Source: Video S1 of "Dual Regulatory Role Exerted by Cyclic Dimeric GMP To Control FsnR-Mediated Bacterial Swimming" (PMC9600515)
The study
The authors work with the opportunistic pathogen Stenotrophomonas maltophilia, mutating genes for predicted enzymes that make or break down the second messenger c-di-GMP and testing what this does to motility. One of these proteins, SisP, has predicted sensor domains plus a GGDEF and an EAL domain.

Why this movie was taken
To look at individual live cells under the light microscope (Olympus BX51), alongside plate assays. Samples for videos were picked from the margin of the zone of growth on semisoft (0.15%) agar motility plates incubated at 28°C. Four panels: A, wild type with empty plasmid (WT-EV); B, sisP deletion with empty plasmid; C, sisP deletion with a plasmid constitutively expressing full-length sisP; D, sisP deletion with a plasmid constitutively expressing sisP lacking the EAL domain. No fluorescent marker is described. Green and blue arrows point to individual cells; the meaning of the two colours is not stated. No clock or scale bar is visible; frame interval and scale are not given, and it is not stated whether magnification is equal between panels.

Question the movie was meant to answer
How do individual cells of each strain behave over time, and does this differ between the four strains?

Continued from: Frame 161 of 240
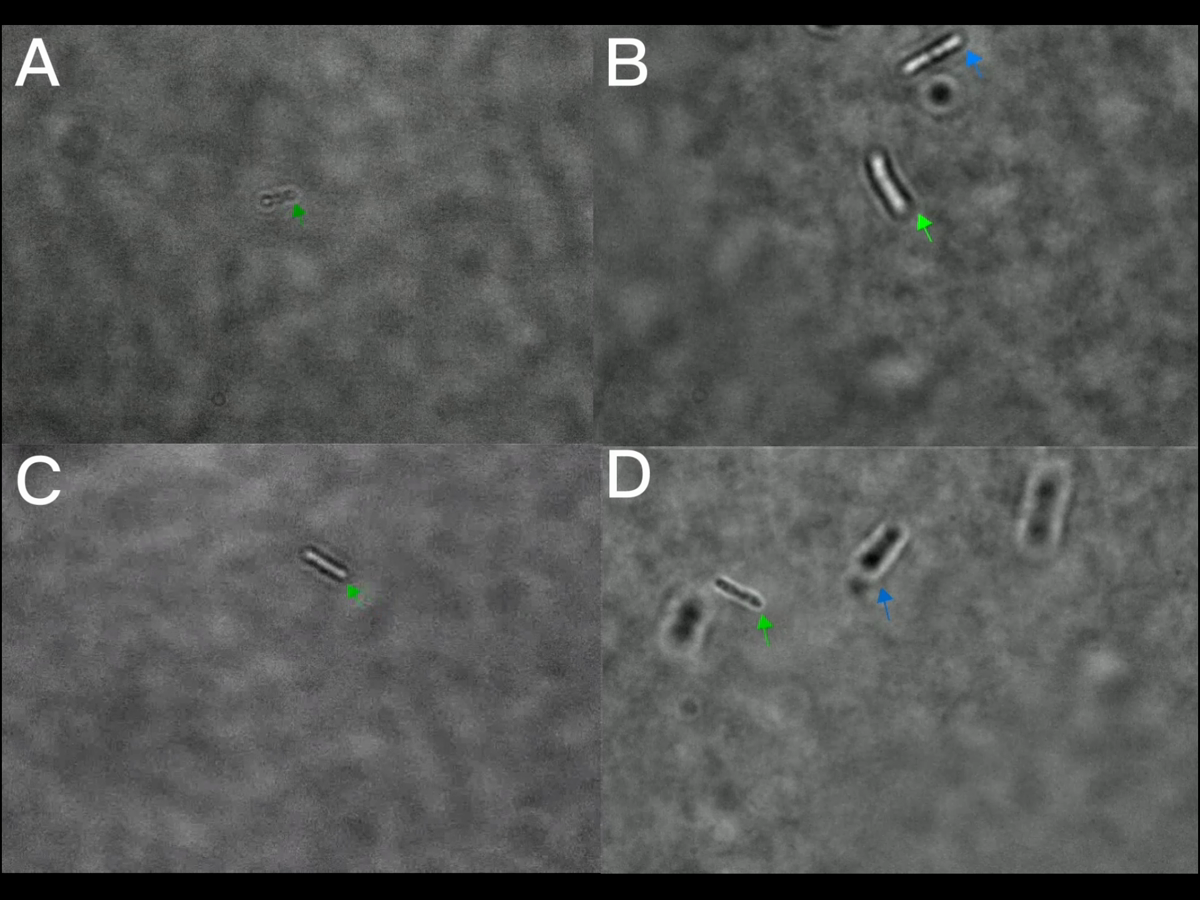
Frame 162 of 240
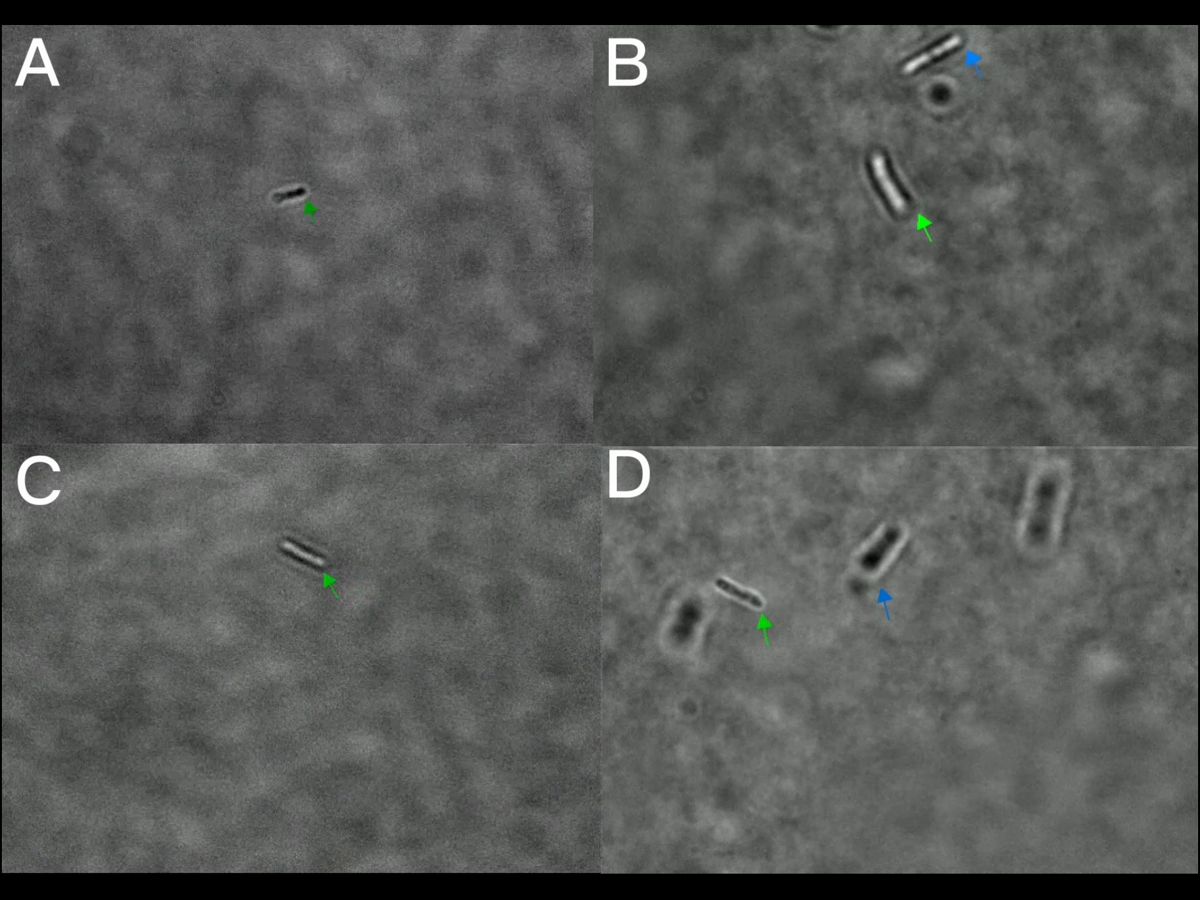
The full-length *sisP* cell has picked up pace again, so its recent slowdown was probably a short fluctuation and not lasting loss of thrust. It advances about half a body length along its long axis in the same direction and turns only about 3 degrees counterclockwise, so its arc has not clearly resumed.

The wild-type cell covers about 0.4 of a body length in its reversed direction, with almost no turn, also a little more than in its last two steps. Because both swimmers dipped and recovered together, a shared shortening of real time per step remains possible for the dip, but not for the wild-type cell's long slow phase, which began when it turned back. Its faded body becomes dark and sharp within this step, which suggests it is bobbing or tilting through focus. Part of its thrust may therefore go into motion in depth.

The deletion and EAL-less cells do not travel while both swimmers move.

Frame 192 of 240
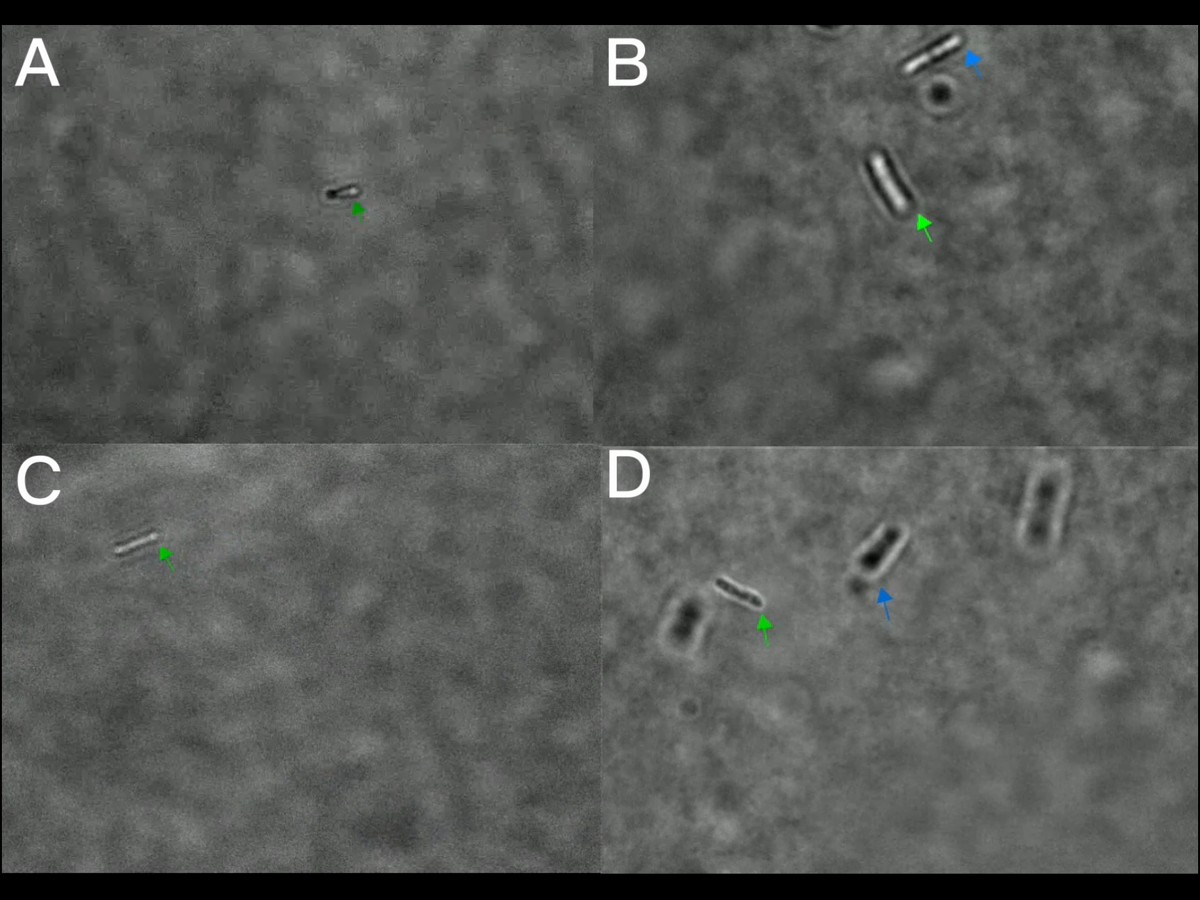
The full-length *sisP* cell is swimming strongly again, which confirms that its earlier slowdown was temporary. It covers about three and a half body lengths, mostly at 0.75 to 0.85 per step, then only about 0.4 in the last step. Its axis turns about 50 degrees counterclockwise. This arc is nearly twice as wide as its earlier ones, so thrust has returned but surface steering is weaker, probably because the cell lies slightly farther from the surface. A blurred round body has also come into its panel at another depth, heading steadily inward, perhaps a second bacterium.

The wild-type cell stays slow in its reversed direction, at about 0.3 body length per step. It tips some 15 to 20 degrees clockwise, then swings partly back, while its heading bends slightly clockwise. Its dark body turns pale first at the leading pole, which suggests that pole shifts in depth before the rest.

The deletion and EAL-less cells hold position. The bent deletion cell looks gradually straighter at an unchanged angle, as a bent rod would if it rolled slowly about its long axis; this again argues against it being stuck all along one side.

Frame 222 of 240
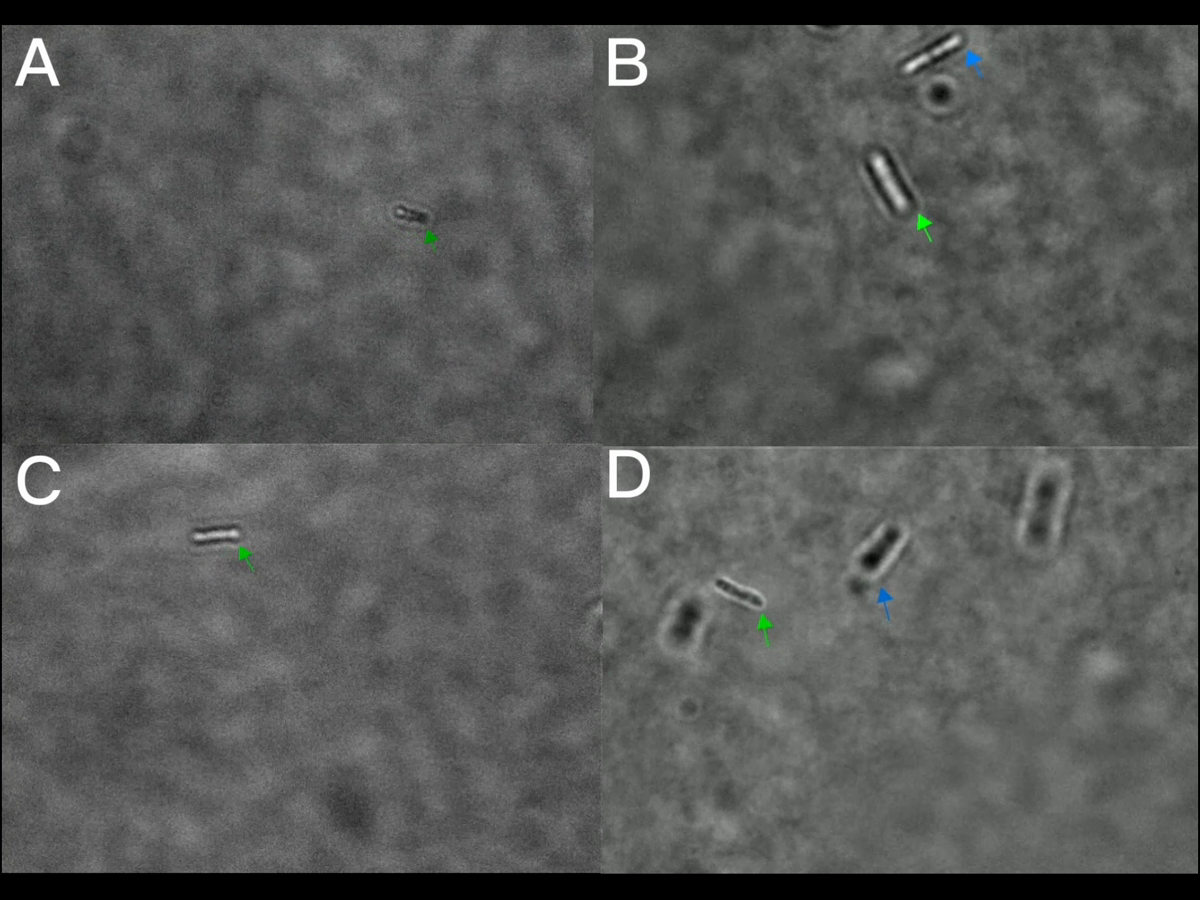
The full-length *sisP* cell has reversed. It now backs along its own axis over ground it has just covered, with the former trailing pole in front. It covers about 1.7 body lengths at roughly 0.2 to 0.5 per step, about half or less of its recent best, and its axis turns clockwise by nearly 20 degrees. Other polar-flagellated bacteria reverse by switching flagellar rotation, which flips their turning sense beside a surface (PMC7834020); that fits here. The blurred body at another depth moves the opposite way and bends smoothly from one heading to another, more like a swimmer out of focus than something carried by flow. Another body enters at the field edge in the last step.

The wild-type cell keeps about 0.4 body length per step, and both its path and axis now bend clockwise, the axis by roughly 20 to 25 degrees. This is the turning sense expected after its earlier reversal. Both cells have thus gone from fast counterclockwise swimming to slower clockwise swimming across a reversal.

The deletion and EAL-less cells stay in place, though the bent deletion cell continues to look straighter.

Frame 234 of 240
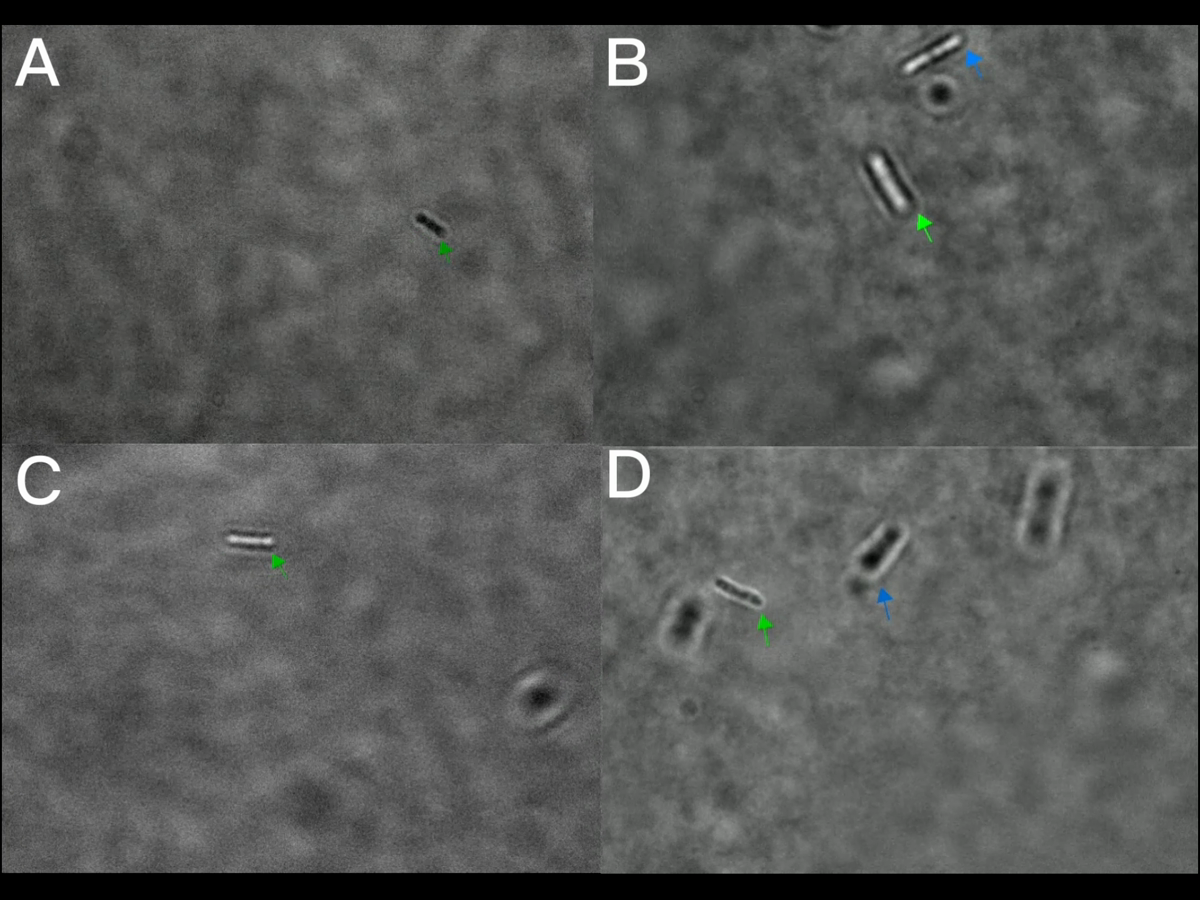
A second swimmer has probably joined the full-length *sisP* panel in this focal range, supporting restored motility in more than the arrowed cell. The entering body covers about one arrowed-cell length per step, roughly along its own elongated axis, and about three times as fast as the arrowed cell. The blurred deeper body moves at less than half that pace on a different heading, and the arrowed cell travels in yet another direction. One shared flow would not readily give three such different motions, although flow differing with depth could contribute.

The arrowed complemented cell gains about 0.35 body length per step and turns clockwise by about 10 degrees, so its reversed, slower swimming persists.

The wild-type cell slows to about 0.3 body length per step, yet bends clockwise by another 20 degrees as its body darkens. This sustained clockwise curve, after a counterclockwise one before it turned back, supports a switch in motor direction with the cell still near the same surface.

The deletion and EAL-less cells do not travel.

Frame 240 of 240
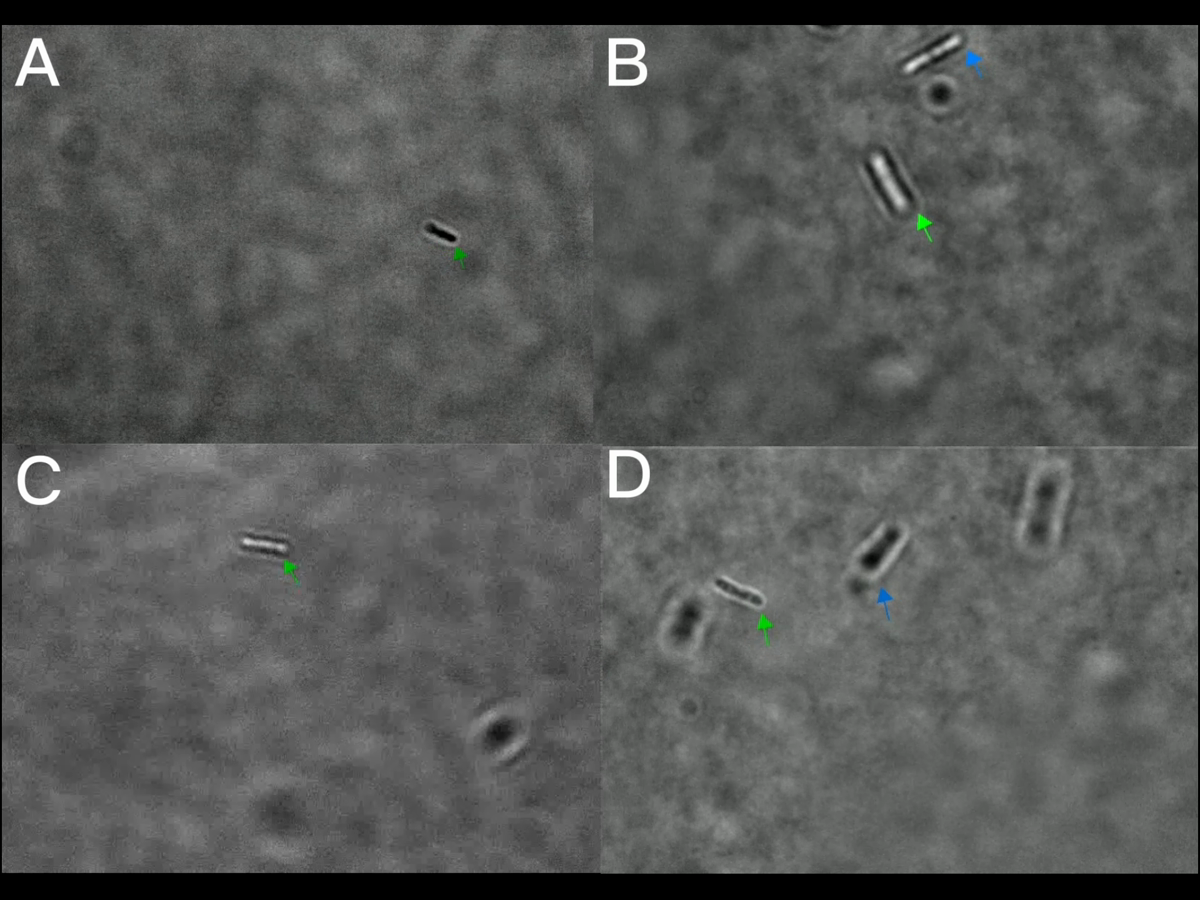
The wild-type and full-length *sisP* cells are still swimming as the movie ends, while no deletion or EAL-less cell has swum. In one last shared step the complemented cell gains about 0.3 of a body length along its axis and turns clockwise by a few degrees at most, so its reversed swimming persists. The wild-type cell covers about 0.4, but its axis tips back counterclockwise by roughly 10 degrees, perhaps wobble on its clockwise curve.

The second body beside the complemented cell moves about 1.1 arrowed-cell lengths along its own elongated axis, as a swimmer would. The deeper blurred body moves less than half as far on another heading, so shared flow explains little of it. Both are probably further swimmers, though out-of-focus bodies cannot be identified with certainty.

The non-swimmers are not all rigid: the bent deletion cell has rocked by several degrees and apparently rolled, and one blurred EAL-less rod has tilted by a few degrees, while others held still. Loose tethering or confinement fits these better than a firm bond along the body.

The strains differ as expected if SisP's EAL domain promotes motility by breaking down c-di-GMP. That remains an inference from few cells, and whether loss of motor function, flagella or detachment immobilises the others is unresolved.

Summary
*Stenotrophomonas maltophilia* swims with one to several polar flagella (PMC2732543). In many bacteria, high c-di-GMP suppresses swimming and favours adhesion; neither flagella nor messenger is visible here. Real time is unknown, so times are frame numbers. The images renew about every six frames, and the holds between are repeated pictures, not motor pauses.

From frames 1 to about 96 the wild-type cell swam at about 0.9 body length per step in a tight counterclockwise arc, as expected for flagellar thrust beside a surface. It halted at about frame 102, then backed along its axis from frame 108 at only about 0.3 to 0.5 per step, at first nearly straight and later, by about frame 186, curving clockwise. The full-length *sisP* cell kept its counterclockwise arc at about 0.7 per step to frame 138, slowed briefly near frames 150–156, sped up again, then reversed between frames 192 and 198 and swam clockwise at roughly half its earlier pace. Both still swam at frame 240.

No deletion or EAL-less cell swam. Most held still, but one slightly bent deletion cell rocked by several degrees (about frames 66–144) and later looked straighter, as if rolling.

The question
The movie answers partly. It clearly shows that the filmed cells differ: wild-type and full-length *sisP* cells swim and reverse, while the deletion and EAL-less cells do not swim. Frames 1, 108, 161 and 240 show this, and the swimmers' steps at 113–114 and 137–138 confirm that time was passing. The pattern supports SisP being needed for swimming, and its EAL domain for that function. Another *S. maltophilia* protein, BsmR, breaks down c-di-GMP through its EAL domain and, when overexpressed, promotes swimming and flagellar gene expression (PMC5498567), so a similar role for SisP is plausible.

It does not show how general this is: one arrowed cell represents each motile strain, although two blurrier bodies in the complemented panel probably also swim. c-di-GMP, flagella and protein levels are not shown, so the mechanism, including whether the EAL-less protein is stable, remains open.

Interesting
1. Each swimmer reversed once, and in both the fast phase curved counterclockwise while the slow phase after reversal curved clockwise. Motor switching explains the flipped curve. The drop in speed by half or more could mean a pulled or a wrapped flagellar bundle, as known from *Helicobacter pylori* (PMC7834020) and *Pseudomonas putida* (PMC5711944). I am confident of the reversals and slowing, not of the flagellar arrangement. Labelled flagella filmed at high speed would show it.

2. The non-swimming cells are not equally fixed. The bent deletion cell rocks and seems to roll, and one EAL-less rod tilts by a few degrees, while others do not move measurably. This suggests a mix of loose tethering or confinement and firmer attachment. The movements are fairly certain, their cause is not. Flow detachment, cells resuspended in liquid, and staining for flagella and matrix would test it.

3. The wild-type cell swam almost straight for many steps after reversing, while its focus changed and one pole changed contrast first (frames 186–192). A wrapped bundle, a tilt or a larger gap from the surface could each straighten the path. My confidence in any one is low. Depth-resolved tracking of many cells, with a known frame interval, would tell.

